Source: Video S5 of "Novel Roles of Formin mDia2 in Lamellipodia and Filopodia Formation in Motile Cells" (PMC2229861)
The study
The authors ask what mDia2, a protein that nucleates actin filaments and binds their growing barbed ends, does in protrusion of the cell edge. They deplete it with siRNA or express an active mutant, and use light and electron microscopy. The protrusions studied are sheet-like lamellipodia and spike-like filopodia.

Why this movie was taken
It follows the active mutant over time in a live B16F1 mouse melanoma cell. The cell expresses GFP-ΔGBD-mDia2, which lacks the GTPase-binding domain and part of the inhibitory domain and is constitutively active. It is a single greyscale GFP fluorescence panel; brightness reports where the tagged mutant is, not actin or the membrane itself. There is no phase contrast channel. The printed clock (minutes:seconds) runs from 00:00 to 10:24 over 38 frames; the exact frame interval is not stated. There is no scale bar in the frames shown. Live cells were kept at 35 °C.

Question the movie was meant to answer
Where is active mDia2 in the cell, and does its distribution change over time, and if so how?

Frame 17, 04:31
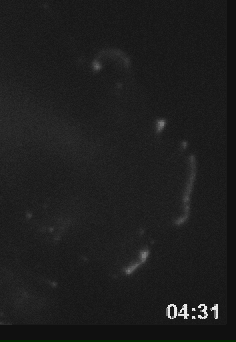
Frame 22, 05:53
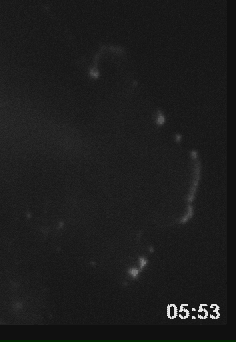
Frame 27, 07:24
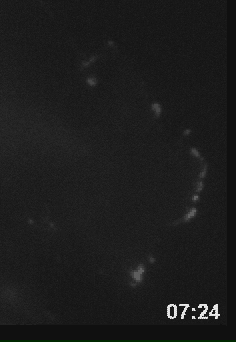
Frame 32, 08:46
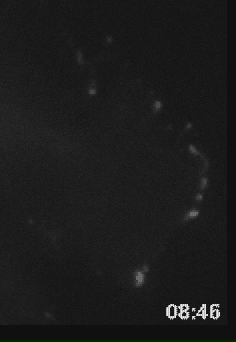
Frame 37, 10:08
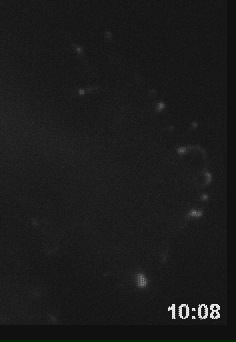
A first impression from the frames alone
A punctum appears anew in the gap, becomes more distinct while the rest of the cell dims, then feeds the lower cluster, while its neighbour fades. Frames: near 04:14 a very faint punctum appears just outward of the older gap punctum, where no line was visible. It becomes more distinct over the next minutes, moves steadily to the lower cluster and is absorbed by about 09:18. The older punctum has moved cellward, and it stalls and disappears around 05:53. Inference: gaining contrast while the overall signal falls suggests local recruitment or gathering of dispersed complexes, not only condensation of a visible line. The notes call it a flanking punctum without explaining its origin, and it tempers the summary's view that the lower cluster grows mainly by pooling. The contrasting fates may reflect stalled versus protruding membrane only a short distance apart.

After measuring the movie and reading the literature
A formin dot brightens beside a retreating line
In one cell, one dot of active mDia2 appears in a gap of the cell edge about half a micrometre from where a bright line had just been, becomes about 3.5 times brighter while the rest of the edge dims, and then merges with that line's remaining cluster.

First, what failed. The claim that the dot arose where no mDia2 line existed cannot be shown. Before its birth the movie would miss even a three-count line in the gap, and bright material of the lower segment lay within 5 px of the spot in the frames just before. Of 19 new dots tracked in this movie, none is a clear case of a dot from darkness. The source of the molecules is untested.

What is seen is one event in one cell. Active mDia2 marks the cell's leading edge as lines that break into dots, which the authors read as the tips of new filopodia. In the gap between the middle arc and the lower segment a dot appears. Its birthplace is at noise in frames 9-14, then three and six times the noise in frames 15 and 16; a hidden seed of about 60 counts is possible. Its signal then rises every frame, from 137 in frame 16 to 647 in frame 24, and levels off. That is 3.5-fold, raw. The older gap dot stays flat to frame 21 and another dot does not rise. Correction for bleaching would make it about fivefold, but cell interior signal barely falls, so that number is insecure. The spot does not narrow, which speaks against focus.

So net local gain is real, as the first reader suspected. The most likely account is a remnant or dim edge material left by the retreating segment that gathers more mDia2. No visible bridge feeds it. Transfer from the older dot is unlikely, although that dot's loss at frames 21-23 overlaps the later part of the rise. A second dot later grows in the same gap from a faint precursor, which favours gathering of dim material.

Two parts of the reading are trimmed. The dot is about 6% of the cluster and the cluster's total falls, so it hardly feeds it. Stalled versus protruding membrane cannot be tested here.

Other movies give no repeat (0 of 5): dots form on lines in S8 and S9 and, by eye, in S6 and S7. The paper counts 31 of 31 filopodia formed from lines and says a dot that emerges and advances would mean local nucleation. Figure 8A shows this cell and apparently the dot, unlabelled. Figure S5 shows lateral movement and fusion. Gradual build-up and fusion of puncta is known for myosin X. What remains new is one measured growth curve. Bleaching the gap beforehand would decide the source.

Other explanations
1. Remnant of, or fission from, the lower segment as the seed: 40%, raised after a check. It does not by itself explain the later gain, as no visible bridge is seen.
2. Condensation of a line too dim to see: 35-40% as a contributor (overlaps with 1). A faint irregular line appears in this gap in frames 28-35 before the later dot; sensitivity is poor before frame 16. A static 2-count line over 17 px would hold roughly 150 counts, against about 500 gained (inference), so it would need flow along the edge.
3. Transfer from Q: 5-8%. P gained over 300 counts by frame 21 while Q was flat, and no bridge shows. Against me: Q's loss at frames 21-23 overlaps P's further rise from 463 to 647.
4. Coming into focus: 8%. No narrowing.
5. Display scaling, codec, noise: under 3% for the trend. Codec flaws exist (frames 25 and 30).
6. Stalled versus protruding membrane: not testable without a membrane channel.

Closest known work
Nearest: PMC2229861 (source, opened): same protein, same cell in Figure 8A; dots by condensation, lateral movement and fusion. Left as new: one dot whose measured signal rises 3.5-fold from below detection in a stretch with no visible line.
PMC5651867 (opened in passages): myosin X puncta move laterally, fuse and build up at initiation sites. Differs in protein.
PMC10047565 (opened in passages): supports formin-driven de novo filopodia in B16-F1 from knockouts. No live mDia2 dot growth in the passages read.
PMC9579038 (opened in passages): FMNL2 recruits IRTKS to start filopodia. Differs in formin; no dot kinetics in the passages read.
The dDia2 work behind the de novo model was not read; the search covers open papers only.

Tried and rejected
- Census of new dots in S5: 19 automatic tracks starting from frame 5 on and lasting at least six detections. None is a clear dot-from-dark case. P had bright material within 5 px in the five frames before birth. Six tracks had less than contrast 6 beforehand: one traces to older dots at the lower-left end, one is a relinked reference dot, one lies at the end of the middle arc, one is inside the cell outline and two are faint. Tracks contain relinking errors.
- Later dot in the same gap: 66 to about 300 counts, frames 33-38, with a faint precursor.
- Lower-left flank dot: about 200 counts, flat, from older dots; not a repeat.
- Display gain, focus, splitting from Q: see rivals.
- Earlier claim that a 1-count line in the gap would be seen: withdrawn after a check.
- Automatic track of the upper gap dot in a check jumped to brighter objects; not used.
- Mass balance with the lower segment: not decidable.

